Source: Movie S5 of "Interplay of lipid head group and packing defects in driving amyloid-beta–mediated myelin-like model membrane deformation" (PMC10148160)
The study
The authors add the human peptide amyloid-beta 40 (Aβ-40), pre-seeded with oligomers, to cell-free giant unilamellar vesicles (GUVs) of different lipid mixtures. They follow binding, membrane shape, fluidity and diffusion over 24 h, testing what lipid shape, packing and charge do.

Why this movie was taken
It is one of a set of fluorescence recovery after photobleaching (FRAP) recordings on three lipid mixtures at 12 and 24 h. This one is a DOPC/BSM/Chol/PIP2 (2:4:3:1) GUV after 24 h with 2.5 µM Aβ-40. Green is the peptide, doped with 10% HiLyte Fluor 488-labelled Aβ-40; the membrane also carries rhodamine-PE, but no red channel appears in the frames provided. Single confocal panel at the GUV's equatorial plane. The white circle marks the region of interest for bleaching (nominal radius 2.2 to 2.4 µm; protocol: full laser power for 30 s, then attenuated imaging). No clock or scale bar is printed; the frame interval is not stated.

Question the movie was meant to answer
Is the Aβ-40 bound to this membrane mobile or immobile after 24 h, judged by the green signal in the circle after bleaching?

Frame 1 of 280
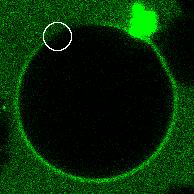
The system is a cell-free vesicle, a single lipid bilayer of DOPC, brain sphingomyelin, cholesterol and PIP2. It is one of the study's three mixtures, distinguished by PIP2, which adds a large, strongly anionic headgroup. After 24 h with Aβ-40, labelled peptide coats the bilayer as a thin rim, while free peptide remains in the surrounding solution. The lumen stays dark, so the membrane still keeps out most of the peptide, with no sign of gross leakage. A very bright mass sits on the membrane, probably a peptide aggregate or a peptide-lipid cluster. The dark areas outside are probably neighbouring vesicles that also exclude peptide.

FRAP asks whether bound peptide moves. If it diffuses along the bilayer or exchanges with solution, unbleached molecules should refill the circle; if it is locked into an assembly, the gap should persist. The rim is already missing within the circle and just beyond it toward the top, then weakly present nearer the mass, although solution peptide beside the gap still gives signal. This suggests the bleach has already happened. The coat also fades gradually on both sides of the circle, perhaps through stray bleaching or peptide movement during the 30 s exposure, but without a pre-bleach frame, initially sparse binding there cannot be excluded.

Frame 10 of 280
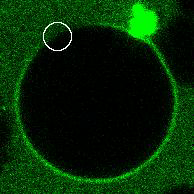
The peptide coat has not visibly refilled by the second image of the series, so any return of bound Aβ-40 is not that fast. The membrane in the circle and the arc beyond it toward the top is still missing its coat, and the edges of the remaining coat have not clearly crept inward, as they would if labelled peptide diffused rapidly along the bilayer. Solution just outside this bare stretch still carries fluorescent peptide, yet no new rim has formed, so fast exchange of bleached for unbleached molecules is not restoring it either. Each image is held for about ten movie frames, so this is only one step of the recording, and slow recovery remains fully possible.

The rest of the rim keeps its coat, so overall fading does not explain the gap. The lumen stays dark, so the bilayer still excludes peptide, and the bright mass remains attached. The slight change in the vesicle's outline is probably drift or thermal undulation rather than remodelling by the peptide.

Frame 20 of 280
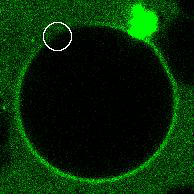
The bound Aβ-40 still shows no clear recovery. The membrane inside the circle has no distinct peptide rim, only the edge between labelled solution and dark lumen. The coat on the left flank may reach slightly closer to the circle, but it is too faint to separate from noise or vesicle movement, so lateral diffusion from that side is possible but not shown. Peptide in the adjacent solution has not visibly rebuilt the coat either.

The bilayer shifts slightly, and the stretch below the attached mass looks a little more curved, probably through drift or thermal flexing. The coat is carried with it unchanged; lipid mobility itself is not reported here. With only three separate images so far, slow or immobile peptide is the leading reading but a provisional one.

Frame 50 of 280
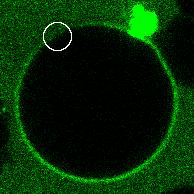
The bound Aβ-40 has still not recovered clearly. At the bleached membrane, signal falls straight from labelled solution to dark lumen with no distinct rim between them, while the opposite side keeps a continuous coat. The peptide therefore neither spreads in quickly from the neighbouring coat nor exchanges quickly with solution, which strengthens the case for a slow or immobile assembly. Multivalent contacts between peptides, or electrostatic binding to PIP2, could hold it there, though this movie cannot separate them.

The thin coat over the top of the vesicle appears to reach slightly closer to the circle, but the flank on the other side looks no fuller and perhaps fainter. That is not the inward filling expected from both sides, so noise or slight vesicle movement is more likely at this stage. The mass persists and the lumen remains dark, so the bilayer still excludes peptide.

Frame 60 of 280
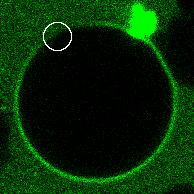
The bound Aβ-40 still has not recovered: inside the circle, signal passes from labelled solution to dark lumen with no peptide rim between them. The faint forward reach of the coat over the top, noted at frame 50, has not held. That coat now fades out farther from the circle, while the opposite flank looks slightly fuller. Peptide diffusing into the gap should make both edges advance and stay advanced, so this back-and-forth fits noise or small vesicle movements better than lateral spreading.

Away from the bleached site, the coat stays continuous and similarly bright, including along the lower flank, where the membrane shifts only slightly. The unbleached peptide there is therefore a largely preserved reservoir that is not visibly feeding the gap. This again favours slow or immobile peptide, although very slow exchange remains possible without a known time scale.

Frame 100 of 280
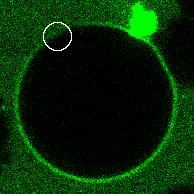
Most of the bound Aβ-40 still fails to return to the bleached membrane, while the coat around the far side and lower flank stays continuous and similarly bright. At the circle, the boundary between labelled solution and dark lumen looks somewhat sharper than at frame 60, with a faint streak along the expected membrane line now. This could be a small mobile fraction, or peptide newly bound from solution, but it barely rises above the solution signal. A sharper edge could also come from the vesicle shifting slightly in the focal plane.

The coat over the top again reaches closer to the circle, but the opposite flank shows no matching advance, so lateral spreading is still not established. The bilayer beside the attached mass changes curvature slightly, probably by drift or flexing, and the lumen stays dark. The balance still favours a largely immobile coat, with slight, slow recovery now possible; it would need to persist and strengthen in later frames.

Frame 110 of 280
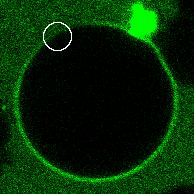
The bound Aβ-40 still forms no distinct rim in the circle, and the faint streak seen along the membrane line at frame 100 has not strengthened. Yet the boundary has not fallen back to its state just after the bleach: then signal at the membrane line was lower than in the solution, and now it is about equal to it. A little labelled peptide may therefore have returned, although the change from one image to the next is no larger than the graininess. The coat over the top is fainter toward the circle and the left flank at most slightly fuller, so no advancing edge shows where such peptide would come from.

The lower right flank shifts slightly inward, yet the coat there stays continuous and similarly bright. The peptide is carried along as the vesicle drifts or flexes. Most of the coat is therefore stably bound, with a small, slowly exchanging fraction possible.

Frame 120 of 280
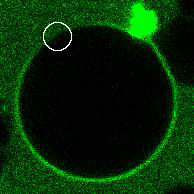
The bound Aβ-40 shows no further gain over this interval. At the bleached membrane, labelled solution grades into the dark lumen without a peptide rim, and the boundary looks as weak as in the first images. One weak image after several slightly stronger ones does not settle whether the faint signal around frame 100 was returning peptide or graininess; if it was peptide, it was very little. The coat over the top is more distinct beside the attached mass but still fades out before the circle, and the left flank has not advanced to match.

The right flank moves only marginally and its coat stays continuous. Unbleached peptide therefore remains available on the membrane and in solution, yet neither source refills the gap quickly. The peptide is probably held in a slowly exchanging assembly, although the unknown frame interval prevents giving a rate.

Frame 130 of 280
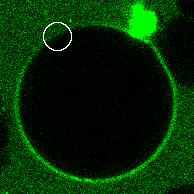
The bound Aβ-40 still forms no distinct rim inside the circle, but the bare arc just beyond it toward the top has begun to carry some signal above the solution. The coat on the left flank fades out slightly farther from the circle than at frame 120, so peptide is not advancing from that side. A one-sided gain could be peptide creeping in from the coat near the mass, binding from solution, or a small tilt of the upper membrane; it needs to persist to count as recovery.

The stretch of membrane below the attached mass shifts slightly, probably by thermal flexing or drift, while its coat stays continuous. That stretch borders a dark region with little solution peptide, yet remains clearly labelled, so its signal comes from peptide held on the bilayer rather than from the surrounding solution. This fits stable binding, but does not by itself show immobility; the persistent gap carries that argument.

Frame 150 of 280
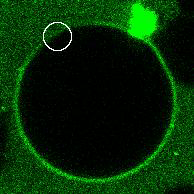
The bound Aβ-40 has probably begun a weak, slow return: signal along the membrane line in the circle now slightly exceeds that of the solution, where just after the bleach it was lower. The arc beyond the circle toward the top keeps the gain it showed at frame 130, and the left-flank coat is clearer toward the circle, with a faint rim running almost up to its edge. The unbleached lower coat has not brightened in parallel, so a general change in brightness does not explain it. A small tilt of the upper membrane could still contribute. The gain remains far below the coat elsewhere, so most of the bound peptide has not been replaced.

The peptide could arrive along the bilayer or by exchange with solution; no sharp edge moves inward to tell them apart. A small bright speck has appeared in solution off the lower right flank, probably a peptide aggregate drifting through the focal plane. It is not on the membrane, so it says nothing about exchange with the coat.

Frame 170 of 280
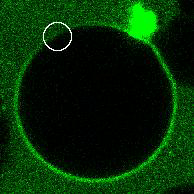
The bound Aβ-40 adds little over this interval, but the weak return seen at frame 150 is not fully lost. Inside the circle the boundary is softer again, and its signal is only marginally above the solution, still more than just after the bleach. The arc beyond it toward the top stays weakly labelled. The left-flank coat, which ran almost up to the circle at frame 150, now fades out somewhat earlier, so its apparent advance was probably focus or noise. Slow, partial replacement remains the best reading, with single images too grainy to follow it step by step.

The speck off the lower right flank disappeared for one image, and a dimmer one now lies slightly nearer the membrane without touching it. It may be the same aggregate passing through the focal plane or another. Particles in solution thus move within this interval while the coat changes little. The membrane below the mass keeps its coat.

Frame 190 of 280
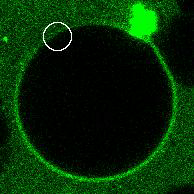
The bound Aβ-40 continues its weak return without building a distinct rim. Faint streaks follow the membrane line in the circle and again sit slightly above the solution, as at frame 150. The left-flank coat is broader and more diffuse toward the circle, as is the coat over the top, so the upper membrane has probably tilted or undulated relative to the focal plane. That makes any single image a poor guide, but the signal at the bleached membrane has stayed above its early level since about frame 140, which tilting back and forth would not easily produce.

Two bright specks, probably peptide aggregates, appear in solution in this interval, one briefly beside the lower left flank and then one beyond the upper left. Neither touches the membrane, so they are not evidence of new binding. The coat elsewhere is unchanged, and most of the bleached peptide has still not been replaced.

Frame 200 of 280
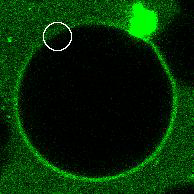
The bound Aβ-40 remains only weakly present on the bleached membrane. The streaks seen at frame 190 have softened, but signal at the membrane line in the circle still slightly exceeds the solution, and the arc beyond it toward the top now carries more than at frame 190. A little labelled peptide has therefore probably stayed there. The left-flank coat, broad and diffuse at frame 190, is narrower and crisper but still fades out before the circle. That resharpening in place points to tilt or undulation of the upper membrane on that side, not to spreading peptide.

The peptide speck beyond the upper left flank, probably an aggregate, has moved slightly toward the vesicle and looks dimmer, but remains in solution. A second small speck lies close outside the left flank without clear contact. The gap persists, so the coat as a whole exchanges slowly, with only a small part replaced so far.

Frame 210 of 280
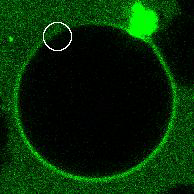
The bound Aβ-40 keeps its faint signal in the circle but still builds no distinct rim. The boundary between labelled solution and dark lumen is somewhat sharper there, slightly above the solution, much as at frame 200. The left-flank coat is crisper and brighter and can be followed almost to the circle, while the arc beyond the circle toward the top looks weaker. Peptide spreading in from both sides would not raise one side and lower the other, so the upper membrane has probably tilted or shifted slightly in the focal plane. The slow gain in the circle, judged over many images, does not rest on this one.

The peptide speck beyond the upper left flank has drifted slightly closer to the vesicle but has not bound. The lumen stays dark and the far coat intact, so the bilayer still excludes peptide and most of its coat exchanges slowly.

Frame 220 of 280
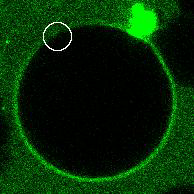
The bound Aβ-40 still leaves the bleached membrane mostly bare. The left-flank coat is again broader and fainter as it nears the circle, so its sharpening at frame 210 was probably the bilayer tilting or undulating through the focal plane. Inside the circle, the signal at the membrane line is weak in this image, though not as low as just after the bleach. The arc beyond it toward the top has regained diffuse signal. A low, blurred gain without a moving front fits slow exchange with solution as well as slow spreading along the bilayer; the two cannot be separated here.

The peptide speck beyond the upper left flank has moved back away from the vesicle and dimmed, so its earlier approach was probably random drift, not attraction to the membrane. The coat elsewhere stays continuous, leaving unbleached peptide available, and most of the gap still persists.

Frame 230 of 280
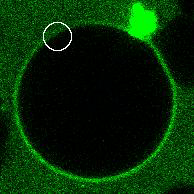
The bound Aβ-40 shows its weak return more clearly. The left-flank coat is narrower and crisper and can be followed almost to the circle's edge, the step inside the circle has sharpened with signal slightly above the solution, and the arc beyond it toward the top is also more strongly labelled, though diffuse. The gain is now on the bleached membrane itself and not on one flank only, which favours some replacement of bleached peptide over tilt alone. It remains well below the coat elsewhere, so most of the bound peptide is slow or immobile on this time scale.

The peptide speck beyond the upper left flank is no longer visible, probably because it drifted out of focus. The stretch below the attached mass keeps its coat. Unbleached peptide is therefore available both on the membrane and in solution, and the movie cannot say which supplies the gain.

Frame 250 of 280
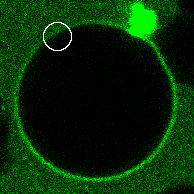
The bound Aβ-40 keeps a faint, partial signal on the bleached membrane, though the crisp left-flank coat noted at frame 230 has blurred again toward the circle. The boundary in the circle is softer than at frame 230, but signal there stays slightly above the solution and above its early level; the arc beyond it toward the top is also easier to follow. Blur that comes and goes fits the bilayer tilting or undulating through the focal plane, while the slow rise underneath it fits gradual replacement of a small part of the bleached peptide.

The membrane just below the attached mass bows slightly outward and the lower left flank shifts marginally, both with their coats intact. A small peptide particle, probably an aggregate, passed just below the vesicle and was gone by this frame without visible binding. Unbleached coat remains plentiful nearby, so its failure to fill the gap still marks most of the peptide as slow or immobile.

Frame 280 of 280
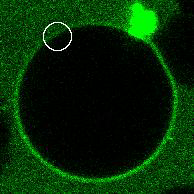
The bound Aβ-40 ends the recording with a slow, partial return rather than none. Just after the bleach, signal at the membrane line in the circle was lower than in the solution; over the last images it is slightly higher, with the largest gain in the arc just beyond the circle toward the top. The return in the circle is roughly a quarter to a third of the way to the coat elsewhere. That coat has not brightened in parallel, and the left-flank edge has not advanced, so no front of peptide spreads in from that side. The faint streaks in this last image are weak because single images are grainy. Slight vesicle drift or tilt could contribute, but would not readily lift the gap alone.

A small peptide spot now touches the outside of the lower right coat. It is probably an aggregate from solution, but with only this last image, docking cannot be told from passing contact.

Most bound peptide is therefore best read as immobile or very slowly exchanging, probably held by peptide–peptide contacts, binding to PIP2, or both, with a smaller fraction that is replaced. Without a pre-bleach image or time scale, neither the final mobile fraction nor a rate can be given.

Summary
A single DOPC/BSM/Chol/PIP2 bilayer, 24 h after Aβ-40 addition, carries a thin, nearly continuous peptide coat and a very bright attached mass, probably aggregated peptide or a peptide-lipid cluster. Labelled peptide remains in solution, but the lumen stays dark. FRAP tests whether unbleached peptide can replace bleached peptide by moving along the bilayer or binding from solution. At frame 1 the coat is missing in the circle and fades gradually on both sides, while solution peptide beside it still fluoresces. Through frame 60 no rim returns. From about frame 100 the deficit at the membrane line shrinks, and from about frame 140 the signal there stays slightly above the solution. By the last images a faint rim lies along the gap, strongest just beyond the circle toward the top, while the coat elsewhere keeps its brightness. The left coat edge sharpens and blurs without lasting progress, probably through focus or membrane movement. Particles come and go in solution, as at frames 150 and 190–220, and at frame 280 a small peptide spot touches the lower right coat. The 280 frames hold only 29 different images, and real times are unknown.

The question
The movie answers partly: after 24 h most bound Aβ-40 is immobile or very slowly exchanging, but recovery is not zero. In the circle, averaged over the last images, the signal has come back about a quarter to a third of the way to the coat elsewhere. Frames 1 and 60 show the bare stage; frames 150, 230 and 280 belong to the weakly refilled one, though a single image is too grainy to show it well. The unchanged lower coat argues against a general brightness change; slight tilt of the upper membrane could still contribute. The sister movie of the same lipid mixture at 12 h gives a useful contrast: there the bleached rim becomes comparable to its neighbours by about frame 120. This fits peptide becoming less mobile between 12 and 24 h, but each is one vesicle, with no stated time scale. The recovery has not clearly levelled off, so the mobile fraction is not fixed by this movie.

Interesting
First, the gap gains signal over its whole width, most toward the top, while the left coat edge stays put. Binding from solution could fill the gap everywhere, and spreading from the coat near the mass could explain the extra gain there. Confidence is moderate in the pattern, low in the route. Bleaching spots of different sizes, bleaching a whole vesicle, or washing out free peptide would separate exchange from lateral diffusion.

Second, the slow majority may be oligomers embedded in the bilayer, with a smaller exchanging pool of monomers. In other work with Aβ42 and liposomes, oligomers and protofibrils carpeted and inserted into the outer leaflet while monomers had little impact (PMC8153238). Applying this to Aβ-40 on PIP2 membranes is a guess. Single-molecule tracking, and FRAP with rhodamine-PE to test whether the lipids themselves still move, would check it.

Third, the lumen stays dark despite a dense coat, so the peptide makes no large, lasting leak visible here. Confidence is high for bulk peptide entry, but small ion-permeable pores would be missed. Dye-entry assays using graded dextrans, calcein or an ion indicator would test for them.

